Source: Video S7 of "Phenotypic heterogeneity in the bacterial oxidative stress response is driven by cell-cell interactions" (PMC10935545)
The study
The authors expose E. coli to hydrogen peroxide (H2O2), in microfluidic trenches and in colonies on agarose, and image single cells to study how and why their stress responses differ.

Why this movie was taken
It looks at a colony rather than cells in trenches. Wild-type, non-motile (flhD-deleted) cells were spotted on LB agarose and grown for 2 h; a drop of 10 mM H2O2 in LB was placed close to the spot and left to dry for about 3 min, and the pad was flipped onto glass. One field shows a section of the colony. Two channels are overlaid: yellow is MutL-mYPet, a fusion present in the cells that forms small foci at DNA mismatches (replication errors); cyan is PgrxA-SCFP3A, a plasmid reporter of grxA promoter activity, used as a readout of the OxyR stress response. Widefield fluorescence, 100x, 37°C, one image every 3 min. The printed clock runs from 3 to 33 min; the caption says imaging started 6 min after treatment, so the clock's zero is uncertain. Scale bar 20 µm.

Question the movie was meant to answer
How do the stress reporter signal and the mismatch foci vary over time and with position in the colony during H2O2 treatment?

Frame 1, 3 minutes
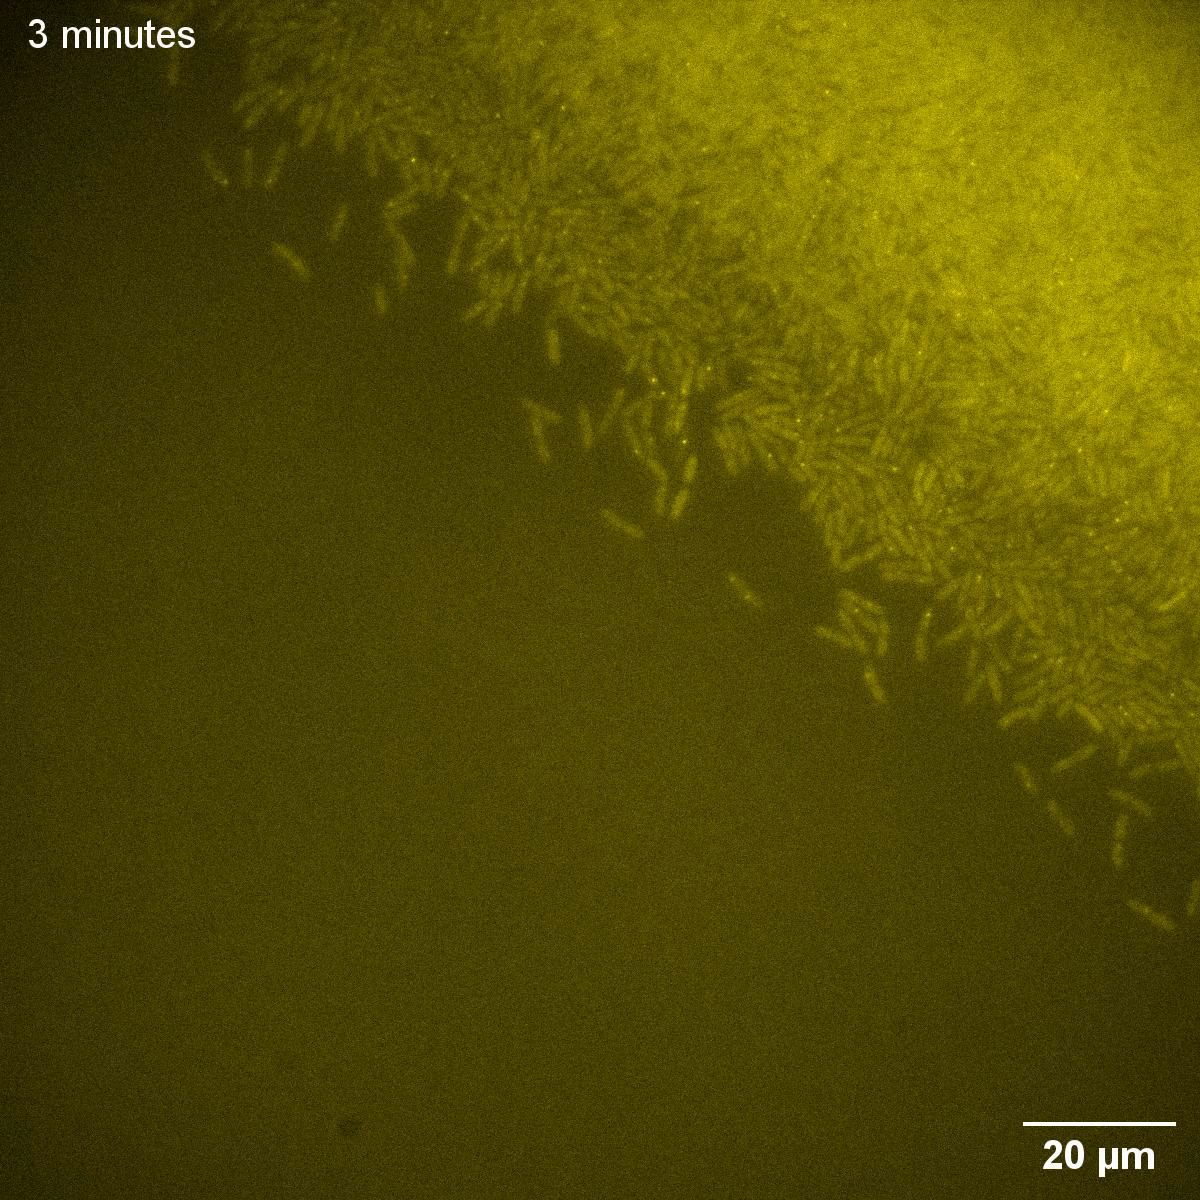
This colony edge is a population of E. coli that can both suffer from H2O2 and remove it. H2O2 crosses the envelope and, from other work, damages DNA and nucleotides through iron chemistry while oxidising OxyR. Oxidised OxyR switches on scavenging genes, including katG and ahpCF, along with grxA. Because scavengers also draw down peroxide outside the cell, outer cells could shelter those behind them; the experiment tests whether position sets both stress response and replication errors. MutS recognises mismatches and recruits MutL, so a MutL-mYPet focus marks an error awaiting repair.

At this first time point, the cells have not visibly induced grxA: MutL-mYPet accounts for essentially all the signal, with no distinct PgrxA-SCFP3A in either rim or interior. That does not mean OxyR is inactive, since transcription, translation and SCFP3A maturation delay the readout by minutes. MutL is mostly diffuse in the cytoplasm, with roughly 100-150 distinct foci across the field, in a minority of cells at the rim and deeper in. Some may be spontaneous, but peroxide is already present: in microfluidic culture, sudden H2O2 raises mismatches about tenfold in a burst that peaks near 5 minutes and lasts about 12 (PMC9827559). These foci may therefore include that burst; without a pre-treatment frame the two cannot be separated. The brighter interior probably reflects crowded, overlapping cells adding out-of-focus light rather than more MutL per cell. Isolated rods beyond the rim lack close neighbours and should be most exposed.

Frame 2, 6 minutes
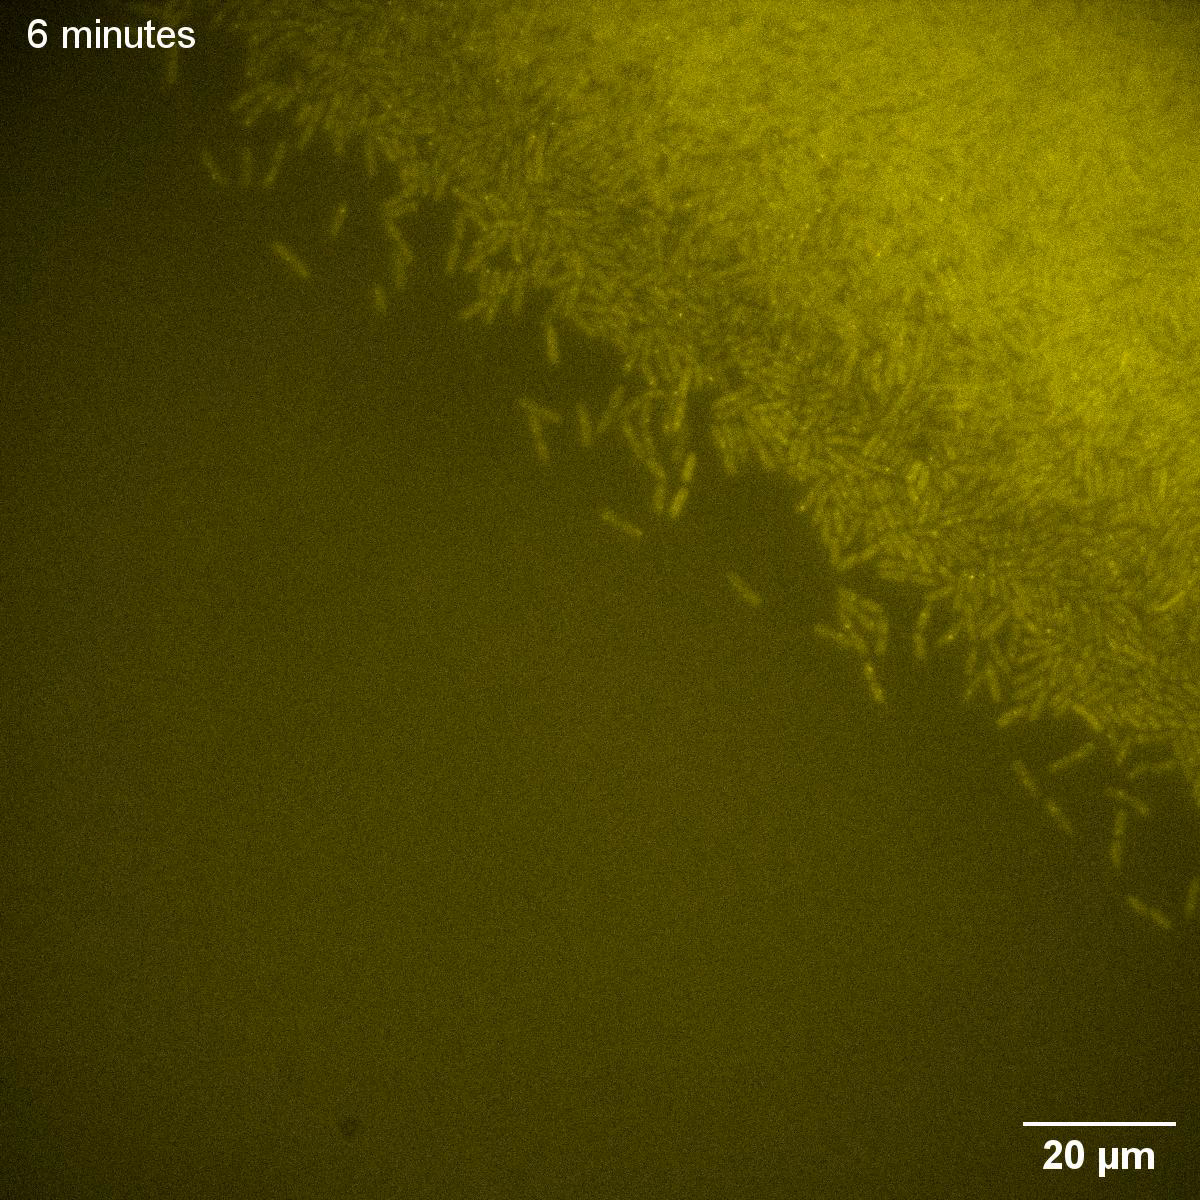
The colony is still in the lag before a visible OxyR reporter response: PgrxA-SCFP3A remains undetectable in rim, interior and isolated cells, so position has not yet separated them. OxyR oxidation is known to take seconds to minutes, so the cells may already be transcribing grxA while SCFP3A is still too scarce or immature to see.

MutL-mYPet foci are fewer and fainter, down by roughly a third. Several bright foci in cells at the rim are gone, while a few appear in other cells, so mismatches are turning over and not accumulating. This turnover probably includes completed repair. It would also fit the falling side of a peroxide-induced burst, or slowed replication making fewer errors. Diffuse MutL-mYPet is a few per cent dimmer, so bleaching hides some weak foci but is too mild to explain the whole loss.

The packed colony is not static. Cells 20-40 µm behind the rim shift outward by about 0.4-0.5 µm relative to the isolated rods, while the rim itself moves only about 0.1 µm and the deep interior hardly at all. Cells at depth are probably still growing and pushing outward, although relaxation of the freshly mounted pad could contribute.

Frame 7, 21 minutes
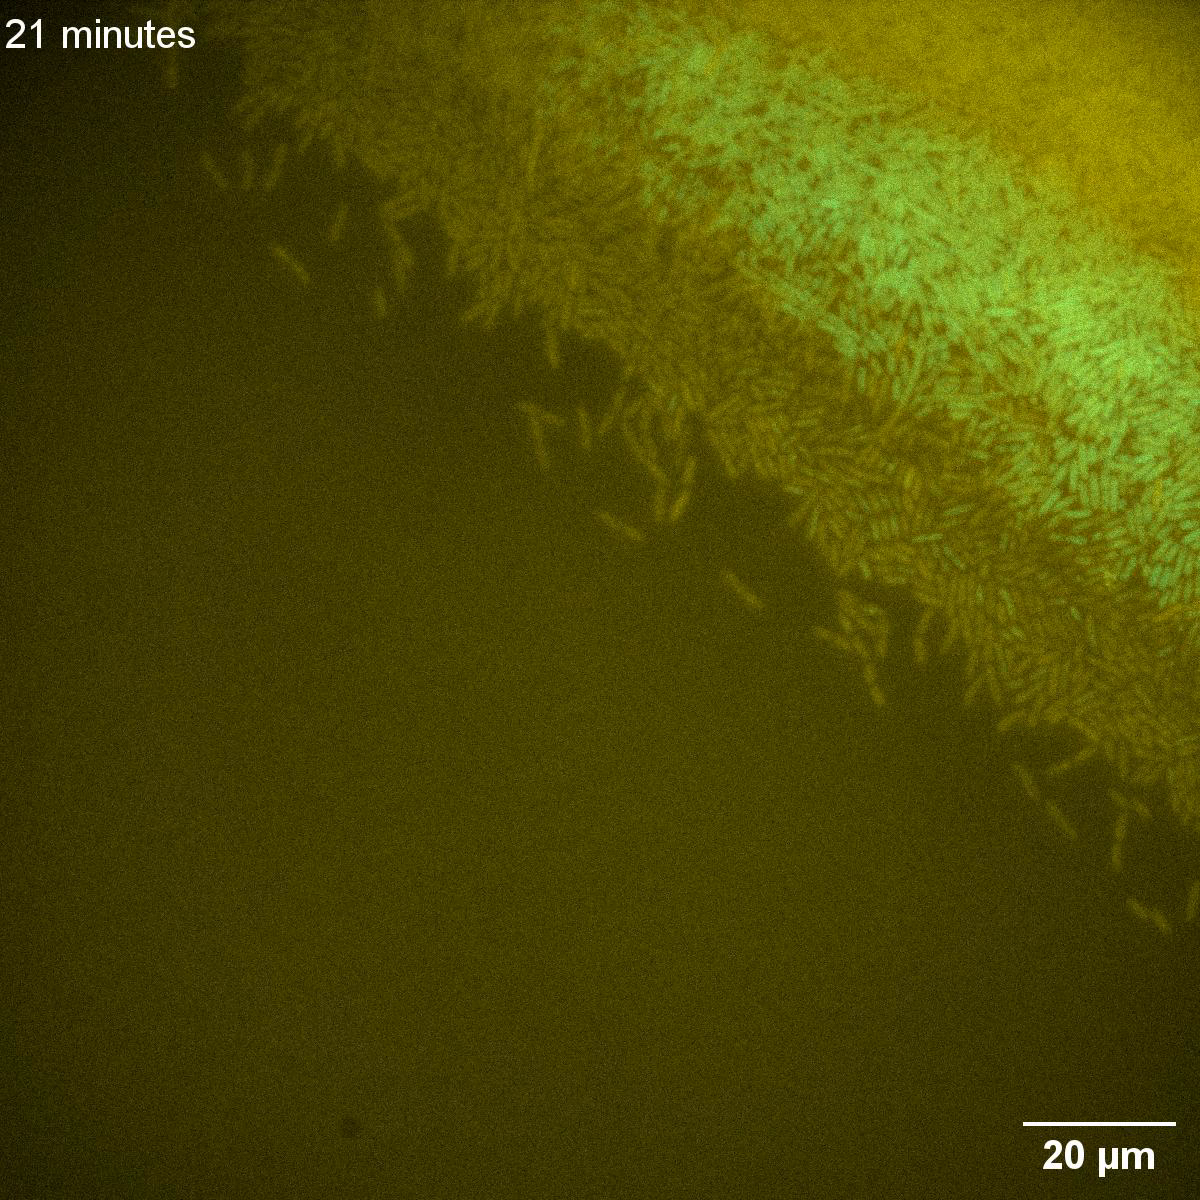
The colony has split into three response zones. PgrxA-SCFP3A first became detectable at 18 minutes in cells about 40-50 µm behind the rim; by 21 minutes a band about 30-55 µm behind the rim is strongly on, while most cells in the 25-30 µm outside it, the isolated rods and the deeper interior show little or none. Reporter lag alone therefore no longer explains the dark rim. The most exposed cells probably took a dose that damages them or slows translation, for a time or for good; peroxide is known to cut elongation by up to about 90% (PMC6698664). Isolated rods show no clear lengthening for 15 minutes, which supports arrest or death.

Band cells probably receive a lower dose because cells around them scavenge peroxide. The interior looks shielded and active: its diffuse MutL-mYPet dimmed until 12 minutes, then rose about 25%, while rim cells and agar did not. Growth and stacking, or more MutL per cell, could explain that. Outward drift of the band was slowest around 12-15 minutes and then picked up, as if growth had dipped and recovered.

MutL foci declined steadily through 9, 12 and 15 minutes to a handful, before any reporter was visible. No later burst appears. The early foci may have been the tail of one, or replication slowed; bleaching and slight defocus hide some weak foci.

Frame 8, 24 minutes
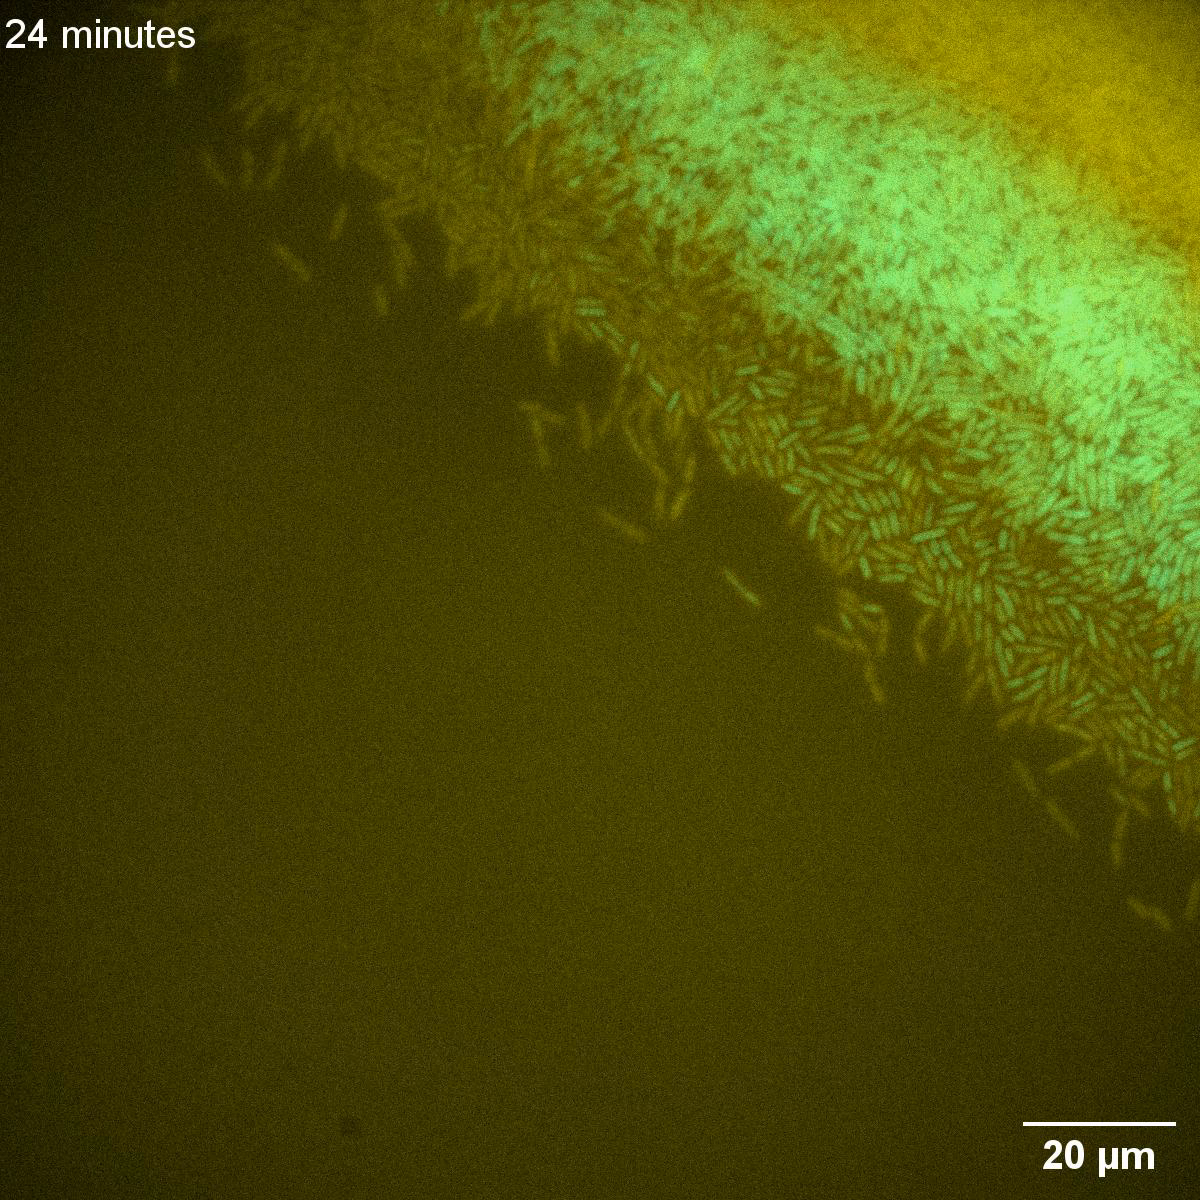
Many rim cells have now joined the OxyR response: within three minutes, rods across much of the formerly dark rim gained clear PgrxA-SCFP3A, while the band behind them brightened and broadened outward. Many rim cells were therefore delayed, not incapacitated.

High peroxide is known to slow translation for a dose-dependent lag before growth recovers (PMC6698664), so rim cells probably resumed reporter synthesis as scavenging by the colony lowered the dose. Slow SCFP3A accumulation finally crossing detection could also contribute.

Rim neighbours still differ sharply, pointing to unequal damage, scavenging capacity or reporter plasmid content. One isolated rod and a few cells in a loose cluster show weak induction, but most isolated rods and one stretch of rim remain dark. The deep interior also stays silent for the reporter while its diffuse MutL-mYPet rises by about another 14%, so these cells are probably growing or making protein behind the shield. The packed rim moves outward by about 0.3 µm and the band slightly more, so the colony is expanding even though isolated rods stay in place; the push may come from growth behind the rim. MutL foci remain scarce.

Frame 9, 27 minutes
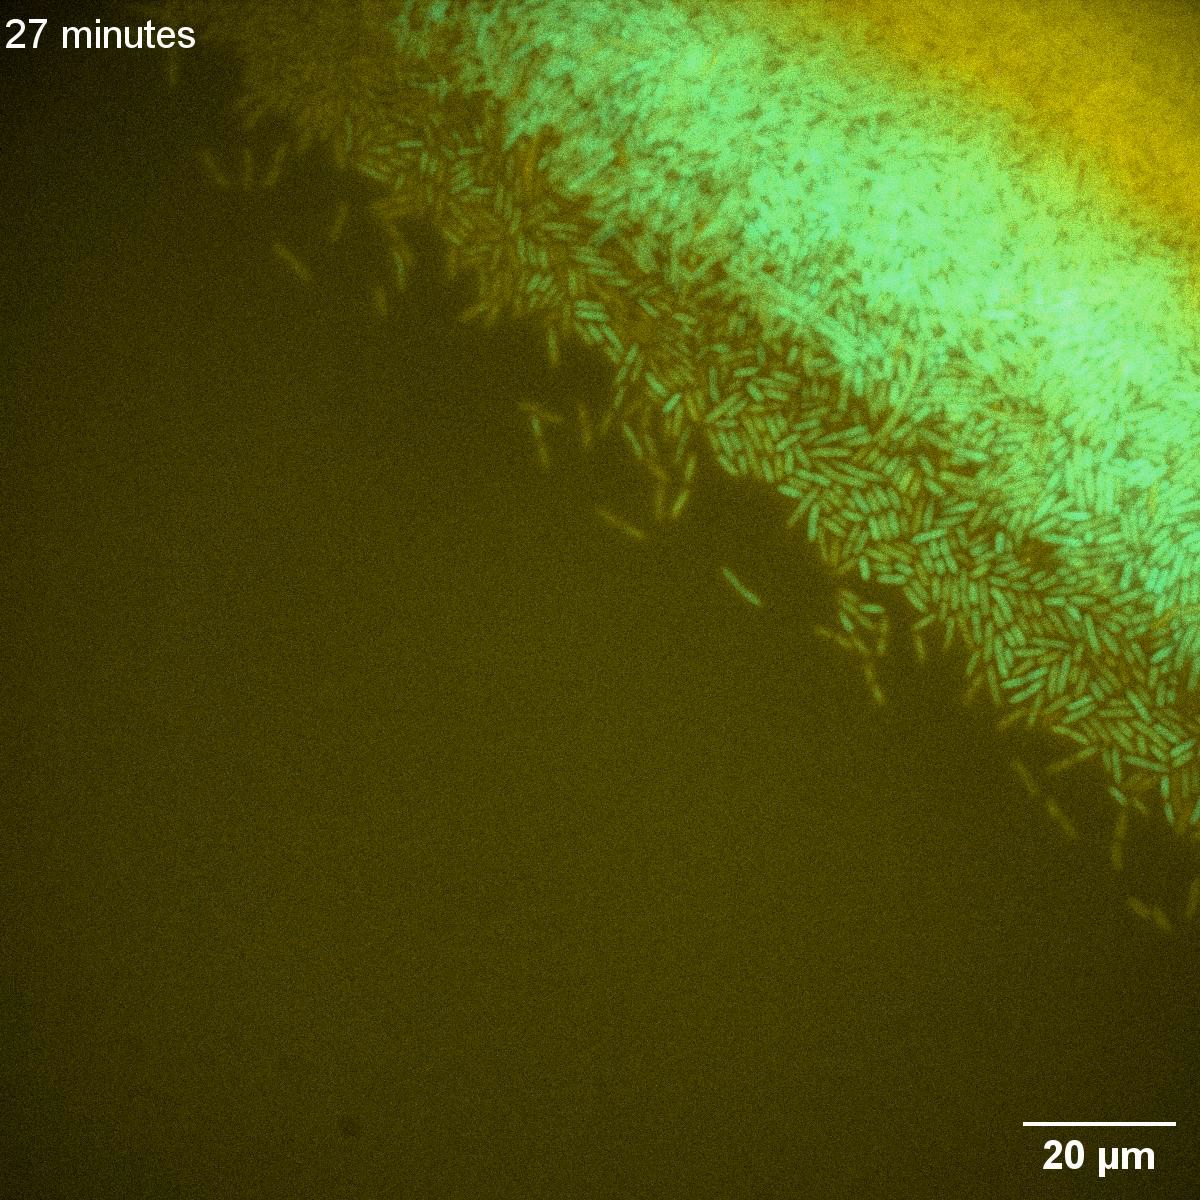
The OxyR response is spreading outward: most rim cells now carry clear PgrxA-SCFP3A, including much of the stretch that was dark three minutes ago, while the band behind them brightens further. Many neighbours that were silent beside glowing rods have caught up, so much of the earlier rim patchiness was a difference in timing rather than plasmid loss or permanent damage. This fits rim cells regaining protein synthesis as the colony scavenges peroxide, though slow SCFP3A maturation may set part of the delay. Because SCFP3A is stable, the brightness records accumulated induction and not how oxidised OxyR is now.

Exposure still seems to matter: the isolated rod that was faint has brightened and a few cells just off the rim have joined it, but most outlying rods and the sparsest stretch of edge stay dim. The band's inner boundary has hardly moved, and interior MutL-mYPet just inside it rises by nearly a fifth. Both favour a shielded, active interior over slowly arriving peroxide.

Expansion is speeding up: the rim shifts outward by about 0.4 µm and the band by about 0.55 µm, more than in the previous interval. Growth somewhere in the packed colony has probably resumed, though cell elongation at the rim is not resolved. Distinct MutL foci remain scarce.

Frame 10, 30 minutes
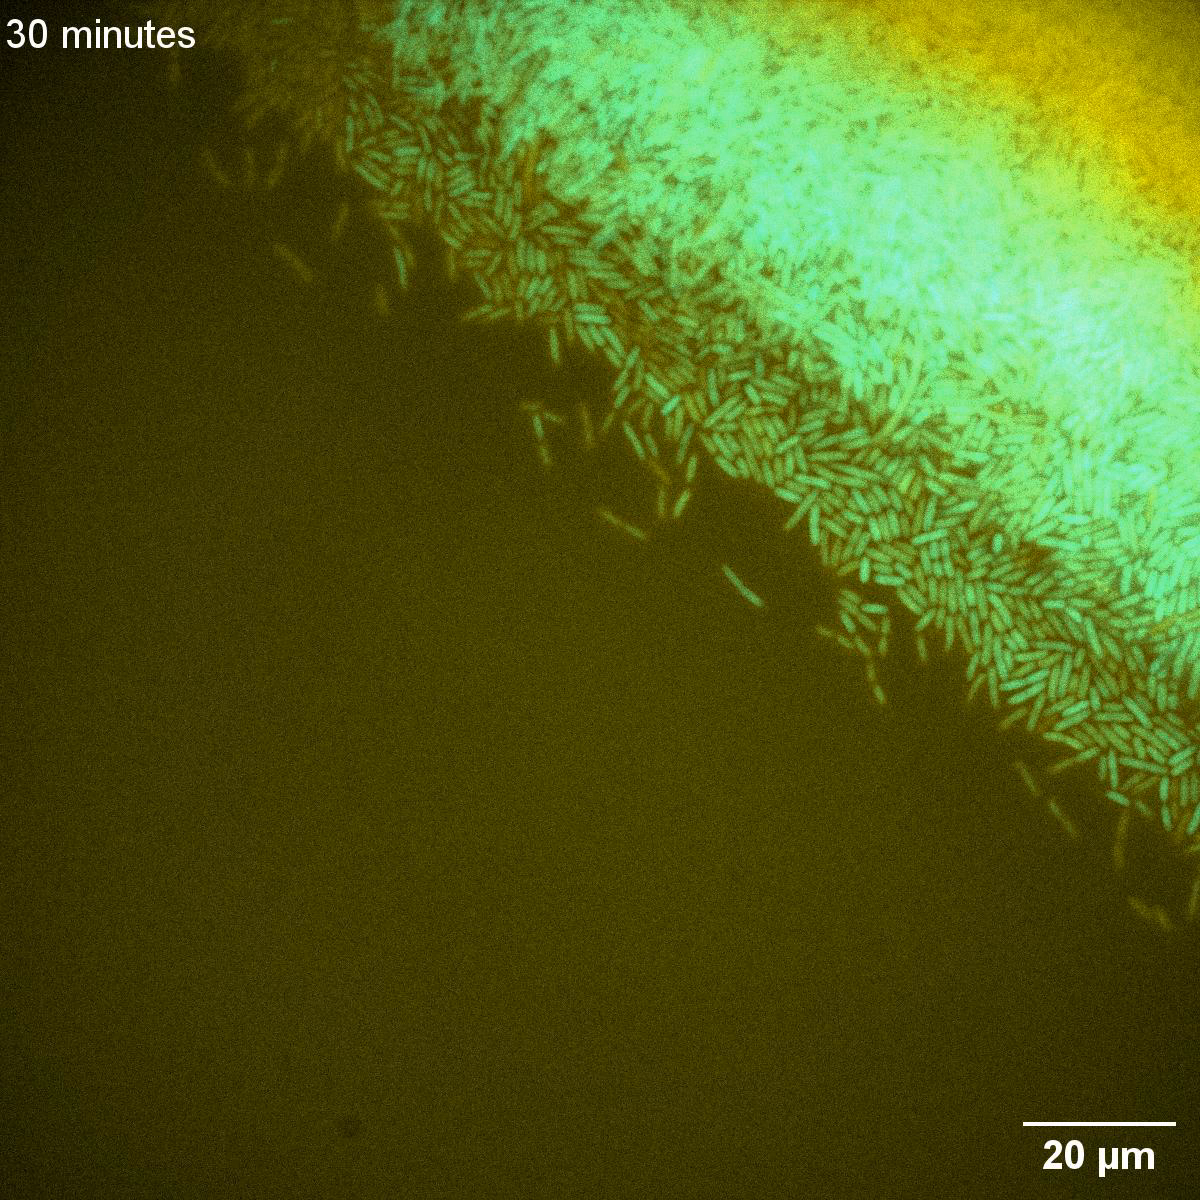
Cells at the rim keep accumulating the OxyR reporter, and the response is now becoming more uniform while it extends along the edge. Nearly every rod along the densely packed edge carries clear PgrxA-SCFP3A, including those that lagged, and the band behind is still the brightest. Rim cells are therefore still making or maturing SCFP3A, probably with translation restored as the colony clears peroxide.

A few dark rods persist among glowing neighbours. They could be lethally damaged, plasmid-free or simply slower. Several rods just off the edge brighten, but most distant ones and the sparsest stretch of rim stay dim, consistent with fewer neighbours to share detoxification.

The band's inner margin shifts only slightly inward, perhaps just light spreading from brighter cells, so the deep interior still looks shielded. MutL-mYPet there climbs by nearly another fifth, which suits cells that keep growing and stacking.

The rim moves outward by about 0.5 µm and the band by 0.6-0.7 µm, so reporter synthesis and expansion now proceed together. Most outlying rods show no clear elongation, but the bright one has reached about 7 µm from a little under 6 at the start. Distinct MutL foci remain scarce, although the strong reporter overlay limits detection within the band.

